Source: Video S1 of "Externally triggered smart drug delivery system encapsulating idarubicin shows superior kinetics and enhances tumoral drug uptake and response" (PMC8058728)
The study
The authors load anthracycline drugs, idarubicin (IDA) or doxorubicin, into thermosensitive liposomes (a "smart drug delivery system", SDDS) designed to release their content at about 42 °C. They study drug release, distribution and uptake in cultured tumor cells and in tumor-bearing mice under local heating.

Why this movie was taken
It is the idarubicin half of an intravital comparison; a companion video shows doxorubicin. A B16BL6 melanoma grows in a dorsal skinfold window chamber on a C57BL/6 mouse expressing eNOS-Tag-GFP in endothelial cells. Green: vessels (GFP). Red: idarubicin fluorescence (543 nm excitation, 585 nm long-pass). IDA-SDDS (18 µmol/kg) was injected intravenously. A coil heated the chamber to 42 °C (about 10 min to reach target), held it there for 1 h, then it cooled to 37 °C for 30 min; printed labels mark heating stages. Single panel, confocal, 10× objective. Images were captured every 10 s, but the interval between movie frames is uncertain. No clock or scale bar is visible in the frames supplied.

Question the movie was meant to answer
Where and when does drug fluorescence appear relative to tumor vessels during heating and subsequent cooling, and how does it change?

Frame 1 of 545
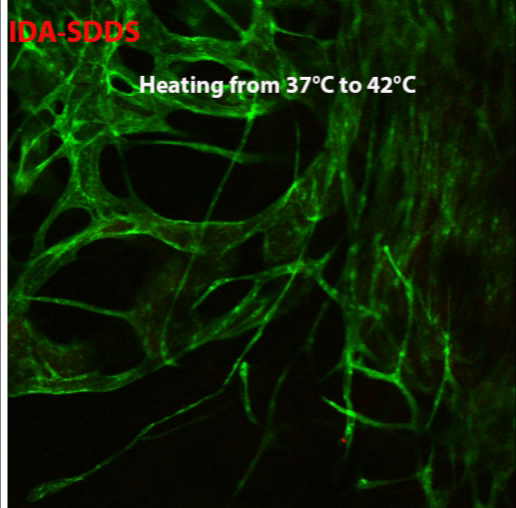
The endothelium of a B16BL6 melanoma forms an irregular network here, outlined by eNOS-Tag-GFP: wide, uneven channels join around vessel-poor islands, and thin capillary-like branches, some with apparently blind ends that may be sprouts or vessels leaving the focal plane, extend into the surrounding tissue. A few thin strands also cross the islands or pass above or below them. Such disorder is typical of tumor angiogenesis. The dark spaces are not empty; they probably hold unlabelled melanoma and stromal cells, the drug's intended targets. Toward one side, elongated, hazy GFP streaks run in parallel, perhaps endothelium of a large vessel or of vessels within aligned host tissue.

Blood should carry the liposomes through these channels. Near 42 °C their lipid bilayer is designed to become permeable and release idarubicin, a small, lipophilic anthracycline that can cross cell membranes and bind DNA. Drug packed in liposomes is usually self-quenched, so release can brighten its fluorescence without more drug arriving. The experiment asks whether released drug stays in blood, enters endothelium or reaches tumor cells, and whether it remains after cooling.

Heating is only beginning. Idarubicin signal is barely detectable, with a faint trace inside some wider lumens and almost none in the tissue between vessels. This fits drug still largely encapsulated, although weak autofluorescence or incomplete filling could look similar.

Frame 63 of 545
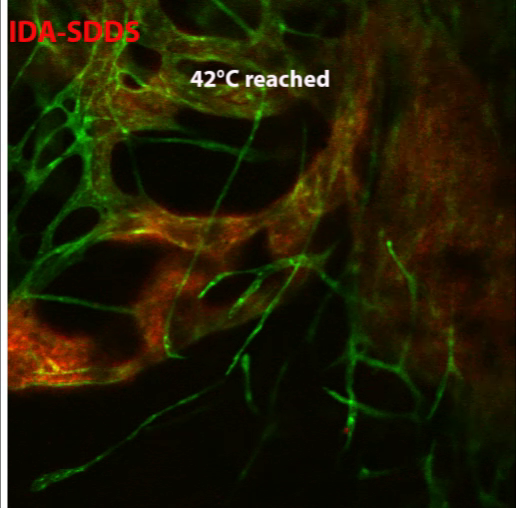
The liposomes are now releasing idarubicin inside perfused tumor vessels. Drug signal barely changes through most of the warming, rises faintly near its end, then climbs steeply in the wide channels as 42 °C is reached and keeps growing. Such a threshold fits bilayers becoming leaky near their melting transition, with dequenching brightening drug already in the blood; continued delivery of liposomes by flow probably adds to it.

Release appears unequal because perfusion is unequal. The broad channels and the hazy streaked region fill, favouring a blood-filled large vessel or vascular bed there, while the thin, blind-looking branches and part of the fine plexus stay almost drug-free. They are probably unperfused sprouts or slow-flow segments.

A thin fringe of idarubicin now extends just past the GFP-marked wall of some channels, perhaps the first drug entering endothelium or perivascular cells, though out-of-focus lumen could contribute. The centres of the vessel-poor islands remain dark, so drug has not visibly penetrated deep into tumor tissue.

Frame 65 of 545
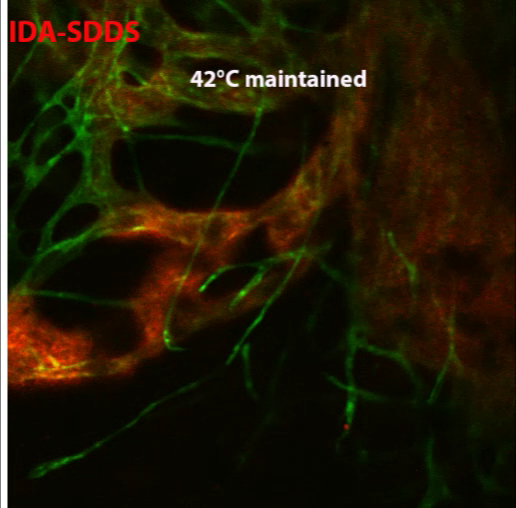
The tumor is now held at 42 °C, and idarubicin distribution has barely changed over these two frames. Drug still fills the perfused wide channels, brightest in the same large segment, and the hazy vascular region, while the vessel-poor islands and blind-looking branches stay dark. Released drug has therefore not visibly reached most tumor cells, although diluted drug below detection cannot be excluded.

The endothelium's GFP weakens in a single step, by about a third in the fine branches, as the tissue jumps slightly. So abrupt a change is a shift of focal plane, from the tissue moving or the microscope being refocused, not loss of vessels or eNOS-GFP. It makes the drug look more prominent relative to the walls without proving further release.

The idarubicin fringe persists along the channel walls facing the islands without a clear gain. It fits early uptake by endothelial or perivascular cells, but out-of-focus lumen could look the same, so extravasation remains unproven.

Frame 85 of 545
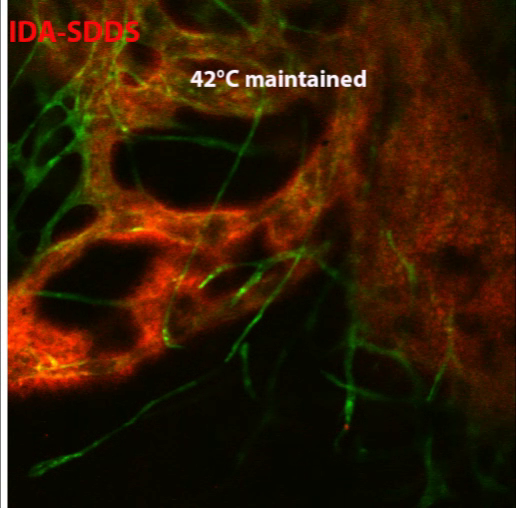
Under sustained 42 °C, idarubicin accumulates quickly in the tumor's perfused vascular bed: signal in the wide channels rises by about two thirds within these 20 frames, steeply at first and then more slowly. This fits flow bringing in fresh liposomes that release drug in the heated tissue. Uptake by the vessel wall may add to it, since bound drug would not wash away with the blood.

The channel bordering the lower island, which was almost only GFP-marked endothelium, now fills with drug along its length, and signal in the link joining the wide channels triples. Drug stays largely between their walls as they fill, which points to blood-borne delivery rather than diffusion from neighbours. These segments are therefore probably slowly perfused rather than closed, or heating has redirected flow into them. Most of the adjacent fine plexus and the blind-looking branches still receive little drug.

The idarubicin fringe just beyond the GFP-marked walls doubles in brightness, most clearly along the brightest segment. This strengthens the case for uptake by endothelial and perivascular cells, though brighter out-of-focus lumen could also produce it. The island centres remain dark, so deep penetration is still not visible.

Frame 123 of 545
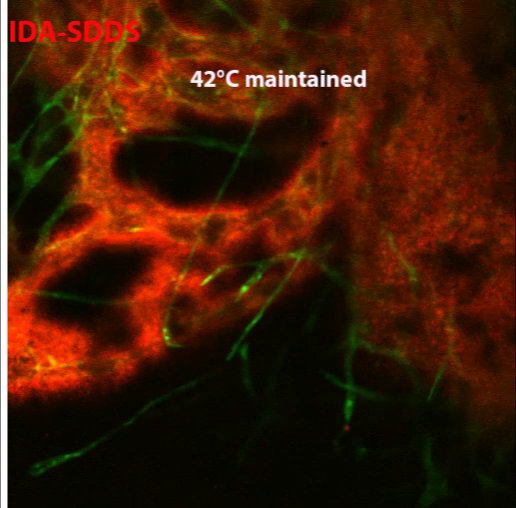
The heated tumor bed keeps gaining idarubicin, now increasingly at the vessel margins as well as inside the channels. The rise is steady, without a new burst, as expected if flow keeps delivering liposomes that release drug while cells retain part of it. The link between the wide channels changes most: drug signal overtakes its endothelial GFP and becomes grainy, possibly from uptake into individual cells, though single cells or nuclei are not resolved.

Drug also creeps a short way into the islands, blurring their edges and narrowing the small island beside the link. Along parts of the rim it looks at least as bright as the lumen, which favors accumulation in endothelial or perivascular cells over lumen blur alone. Local GFP fading in the adjacent plexus suggests some focal drift, so the exact spread is uncertain.

Island centers and most blind-looking branches remain nearly drug-free, so delivery still follows perfusion.

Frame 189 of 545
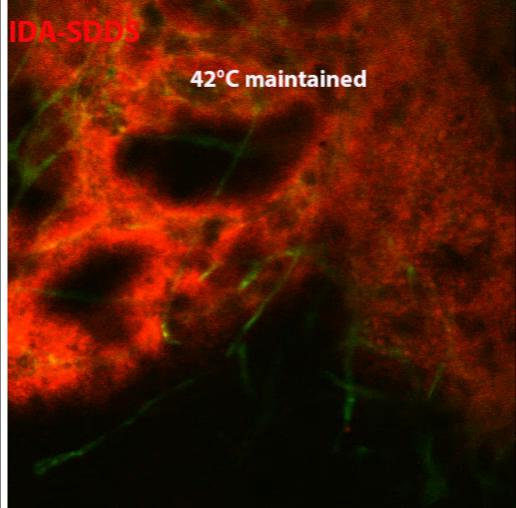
Idarubicin is now spreading from the heated tumor's vascular bed into neighbouring tissue, while the vessels themselves stop gaining. Drug signal in the wide channels and the link reaches its maximum late in this interval. Beyond the walls it keeps rising: haze builds between the GFP-marked strands of the adjacent plexus, roughly tripling there, and the small island beside the link fills progressively from its rim. This gradual filling fits released, lipophilic drug crossing vessel walls and being retained by nearby cells, although late perfusion or drug above or below the focal plane could contribute.

The drug-filled bands and the broad hazy region become grainy, with small dark gaps that may be cells or spaces with less drug. Many bands now look more like vessels plus drug-laden perivascular tissue than blood-filled lumens alone.

The dark part of the lower island shrinks by nearly half and that of the upper island by about a quarter, yet both keep dark centres. Tissue around the blind-looking branches stays nearly drug-free, so penetration remains short-range. Endothelial GFP fades and some strands shift late on, probably from focal drift and perhaps bleaching, so vessel loss cannot be inferred.

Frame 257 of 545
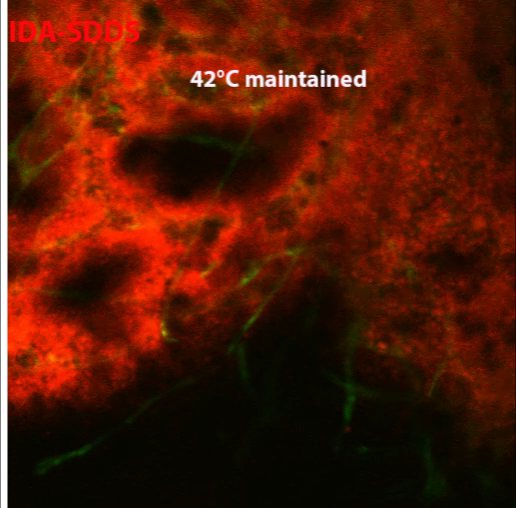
The tumor is now redistributing idarubicin more than filling with it. The wide channels dim slightly although 42 °C is maintained, while tissue outside their walls keeps loading. In the link, the former lumen becomes paler than the tissue flanking it, and small drug-poor gaps edged by GFP open along its centreline. This fits blood carrying less free drug while cells around the vessel hold what they have taken up; stalled flow with drug leaving through the wall could look similar.

The vessel-poor tissue is where drug now gains most. Haze in the small island beside the link more than doubles, the fine plexus brightens further, and the lower island's dark core halves as drug advances from its rim. Such graded filling fits short-range diffusion slowed by cells that bind drug along the way, though drug outside the focal plane could add to it.

In the broad hazy region, drug becomes patchier rather than brighter, as expected if cells retain drug while the blood-borne part falls, but a small focal drift could also sharpen this texture.

The upper island stays dark centrally. Thin GFP-positive strands cross the islands without visible drug, so they are probably poorly perfused or lie at another depth. Tissue around the blind-looking branches also remains nearly drug-free.

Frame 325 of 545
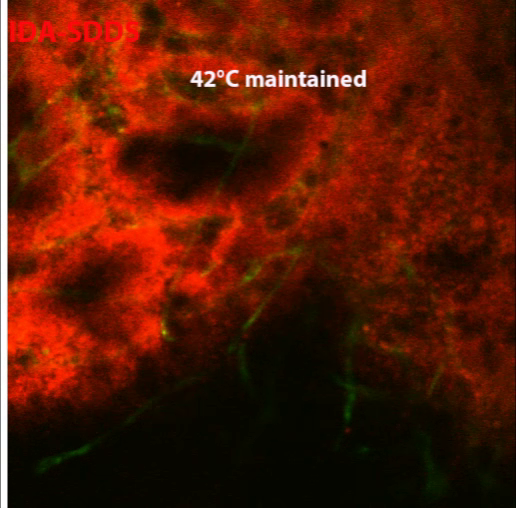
Idarubicin is still moving inward from the loaded tissue, slowly and without a burst. The small island beside the link gains most in brightness, while the lower island's dark core shrinks by about two thirds and fills with faint haze. The upper island gains haze at its edges and its tapered end, but its centre brightens only slightly. This graded, rim-first filling fits drug diffusing down a concentration gradient while cells bind much of it along the way. The smaller islands have the shorter distance to fill, though drug above or below the focal plane could contribute.

The brightest bands barely change on average, so supply may now roughly balance loss and binding, or parts of them may be near the detector's limit. In the link, the drug-poor gaps along the former lumen persist beside brighter flanks, which favours drug held mainly by tissue outside the blood.

More haze reaches the plexus beside the link, while the tissue around the blind-looking branches remains nearly drug-free. Heating for most of an hour has therefore brought visible drug to tissue close to loaded vessels, but not to that vessel-poor margin.

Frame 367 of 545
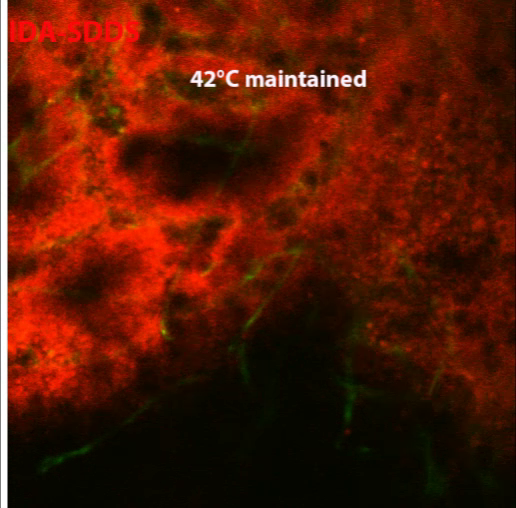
The tumor has reached a near-plateau late in the 42 °C hold: total drug signal is steady, but it is still moving out of the vessels' territory. The former channels dim by a few percent, the link by nearly a tenth, while the lower island and the small island beside the link keep gaining. Blood is therefore probably supplying less released drug than the channels lose, and cells outside them are retaining it. A few saturated spots in the brightest bands could hide small changes there.

The lower island's core loses more contrast as faint drug haze continues inward from its rim, and the upper island's centre, still dark, brightens very slightly. Probably the gradient has flattened where the distance is short, while binding in the cells at the rim still holds drug back from deeper tissue.

The broad hazy region dims slightly and stays grainy. Falling blood-borne drug with retention in cells could explain this, and GFP weakening in some strands leaves focal drift or bleaching possible, although neither would brighten the islands at the same time. Tissue around the blind-looking branches stays nearly drug-free.

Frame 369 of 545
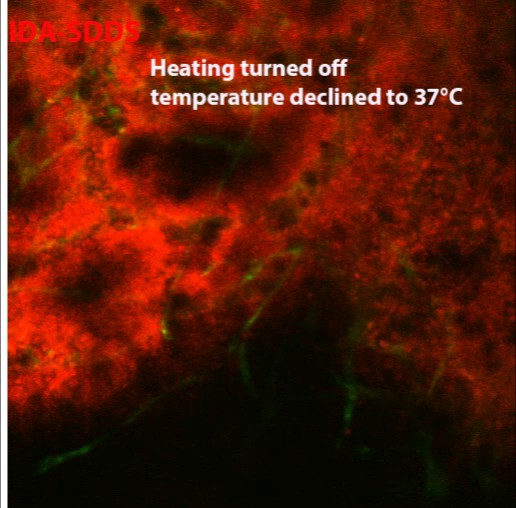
Heating has just been switched off, and the tumor holds its idarubicin essentially unchanged: the bright perivascular bands, the grainy hazy region and the dark core of the upper island look as they did late in the hold. This is too early to judge retention, because the tissue has probably cooled very little and two frames cannot reveal slow washout.

The conditions behind the signal should now change. As the tissue falls below the liposome membrane's transition range, bilayers should become less leaky, so blood would bring in less freshly released drug. Drug free in plasma could then wash away, while drug bound inside cells should stay. The channels had already begun to lose signal while heat was on, so any further loss during cooling cannot be put down to cooling alone.

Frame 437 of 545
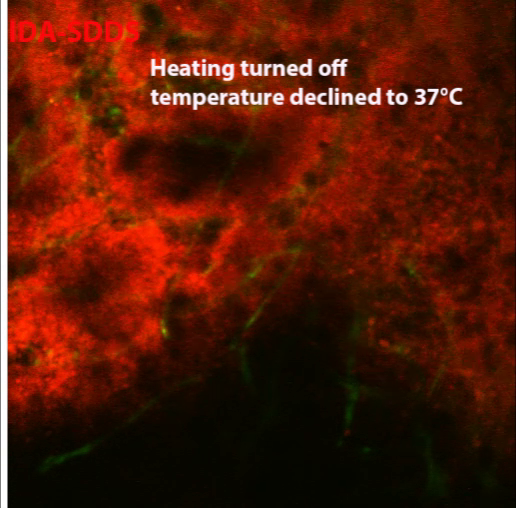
The tumor keeps most of its idarubicin as it cools, so continued heating is not needed to hold the drug in place. What shifts is where it lies. The former wide channels dim by several percent, more in the brightest ones, continuing a decline that began under heat, while the lower island's core gains about a third and its last dark patch fills with haze. A uniform loss from bleaching or focus would not brighten the island, so drug is probably still diffusing inward from a loaded reservoir.

Along the link, the former lumen remains visibly poorer in drug than its flanks, with GFP-edged gaps, though never drug-free. This favors drug bound in endothelial, stromal or tumor cells over drug free in plasma, which flowing blood should have cleared. Stalled flow could still trap some drug, and compartments within cells are not resolved.

The hazy region changes unevenly, dimming in its middle but brightening in an oblique band to one side, which some focal drift could produce.

The upper island's centre gains slowly yet stays dark against its rim, and the tissue around the blind-looking branches remains nearly drug-free. Retention is therefore strong, but it largely preserves the uneven delivery set during heating.

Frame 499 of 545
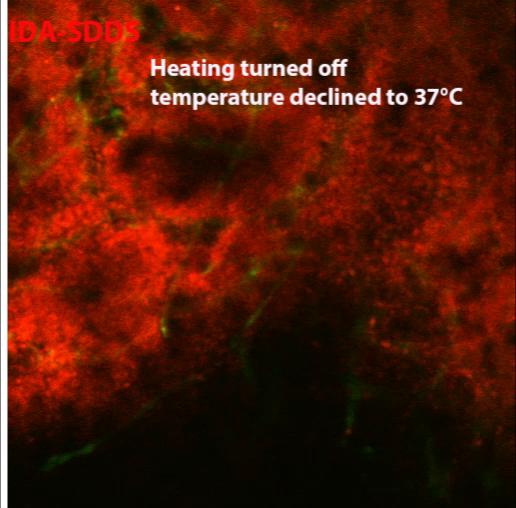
The loaded tumor tissue still holds most of its idarubicin deep into cooling, but the former channels keep fading slowly, by a further 8% or so, and the link breaks up into drug-rich grains separated by darker, GFP-edged gaps. There is no abrupt washout. Over the same frames the centres of both islands brighten by about a quarter, so drug probably continues to move inward while cells near the vessels retain the rest. Focal drift may account for part of the fading, since endothelial GFP weakens too.

In the broad hazy region, an oblique, drug-rich band gains by a third while the tissue around it becomes patchier, with bright cell-sized grains and darker gaps. Fresh release is an unlikely cause, because the liposomes should be largely stable near 37 °C. As a neighbouring GFP-marked strand fades over the same period, the tissue is more probably drifting through focus, bringing already loaded vessel or perivascular tissue into view. Local redistribution, with loosely held drug leaving and bound drug remaining, could add to the graininess.

Tissue around the blind-looking branches remains nearly drug-free, so cooling has not evened out delivery.

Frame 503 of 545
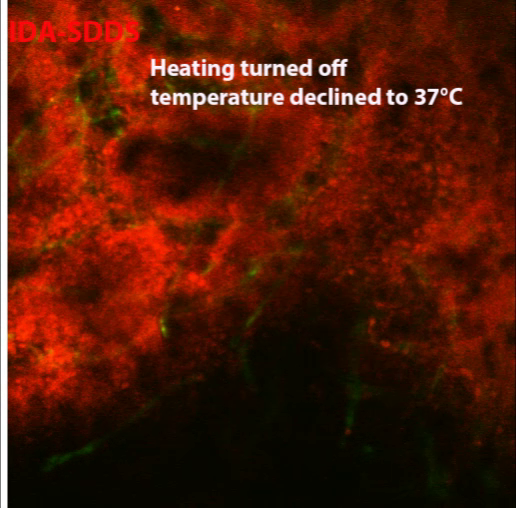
The tumor ends these four frames with almost the same idarubicin it began with, after a brief flicker. For two of them, drug and endothelial GFP dim together across vessels, islands and hazy tissue, drug by about a tenth, and then both return. No release or washout would affect two unrelated labels alike and reverse so fast, so the tissue most likely moved out of focus for a moment.

The perivascular bands and the grainy hazy region stay loaded, the upper island remains darker than its rim, and the tissue around the blind-looking branches is still nearly drug-free. Drug bound inside cells, probably much of it to DNA, would persist like this when little new drug is being released, but so short an interval adds little to the case for retention.

The thin GFP-marked vessels bordering the drug-poor tissue fade with the flicker and recover, so the endothelium has not visibly changed.

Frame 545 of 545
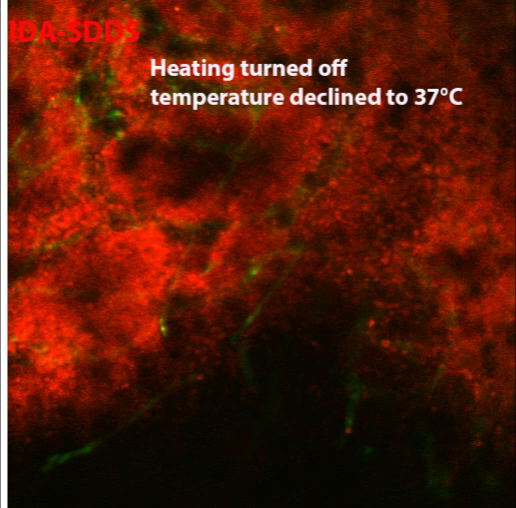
The tumor ends the cooling period still loaded with idarubicin. Drug signal rises by several percent over this interval, but endothelial GFP rises with it and thin vessels sharpen, even in drug-free tissue. The general brightening is therefore probably tissue returning to focus rather than new release, and it also shows that some of the earlier fading of drug and GFP was focal.

The islands gain more than this general rise: haze in the lower island becomes more even, and the upper island's centre brightens too. Slow inward spread from the loaded rim fits, although depth blur could contribute. The upper island is still the darkest tissue among the loaded vessels, yet it now carries clearly more drug signal than the tissue around the blind-looking branches, which remains nearly drug-free.

Along the link, the former lumen stays poorer in drug than the grainy tissue beside it. Drug bound inside cells, probably largely to DNA, best explains what persists, although stalled flow could also trap some and the frames do not resolve nuclei. Heat-triggered release therefore left lasting drug beyond the vessel walls, but its reach follows perfusion and short-range spread. Drug signal alone cannot show whether the loaded cells are dying.

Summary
Blood carries idarubicin-loaded liposomes through an irregular B16BL6 vessel network, and heat makes their membranes leaky. No clock is visible; at 10 s per frame the movie would last about 91 min, close to the stated protocol, but many frames after 183 are repeats, so elapsed times are approximate. Drug signal is faint for most of the warming (frames 1–45), begins to rise just before the 42 °C label at frame 46, and climbs steeply in wide, perfused channels through about frame 85, as expected for threshold release and dequenching. The channels reach their maximum near frame 170, well before heating stops at frame 368. They then lose about a fifth of their signal by the end, while tissue beyond their walls keeps gaining, so total signal stays nearly flat from about frame 280. In the link, the former lumen becomes poorer in drug than its flanks. The lower island fills almost completely, the upper island only partly, and tissue around the blind-looking branches stays nearly drug-free to frame 545.

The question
Mostly answered. Drug fluorescence appears first inside perfused vessels around 42 °C (frames 40–63), reaches the tissue just outside their walls early in the hold (frames 65–123), then spreads into the plexus and islands (from about frame 120). From about frame 170 the balance reverses: channels fade during both heating and cooling while the islands keep filling. Other work in this tumor model saw doxorubicin released inside vessels, taken up by surrounding cells and cleared from lumens after an hour of heat [PMC4628091], and the companion doxorubicin movie ends with dark lumens in speckled, drug-loaded tissue. Here lumens never clear so fully, which could reflect drug in vessel-wall cells, blur from loaded tissue above and below, or stalled flow. Retention by cells is likely, but nuclei and cell types are unresolved. Brightness is not concentration: dequenching, binding, some saturation and focal drift all affect it. Without an unheated control, heat dependence rests on timing.

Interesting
1. The fine plexus beside the link stays mostly drug-free at frame 85 but is largely loaded by frame 325. Its late, graded filling favours diffusion from neighbours, in contrast to the lower island's bordering channel, which filled between its walls within about 20 frames and so was probably fed by blood. Confidence is moderate. A co-injected large dextran and red-cell tracking would separate flow from diffusion.

2. Small, GFP-edged dark gaps open along the former wide channels from about frame 257 and persist. Their place along the centreline, and the dark lumens in the doxorubicin movie, make drug-poor lumens the most likely reading; cells with little uptake or melanin absorbing light remain possible, especially in the hazy region. Z-stacks with plasma, nuclear and membrane labels, repeated in unpigmented tumors, would help.

3. Endothelial GFP falls by about four fifths in drug-poor branches, already by a third before the 42 °C hold, whereas vessel GFP in the doxorubicin movie falls only about a tenth. Part is focal: one abrupt step at frame 64 and a partial recovery at the end. If imaging settings matched, bleaching alone would not explain the difference; a steady loss of focus, or injury from heat or idarubicin, could, but branches without visible drug argue against drug as the main cause. Confidence in injury is low. Heated drug-free and unheated controls with z-stacks, plus dextran leakage and endothelial death markers, would test this.

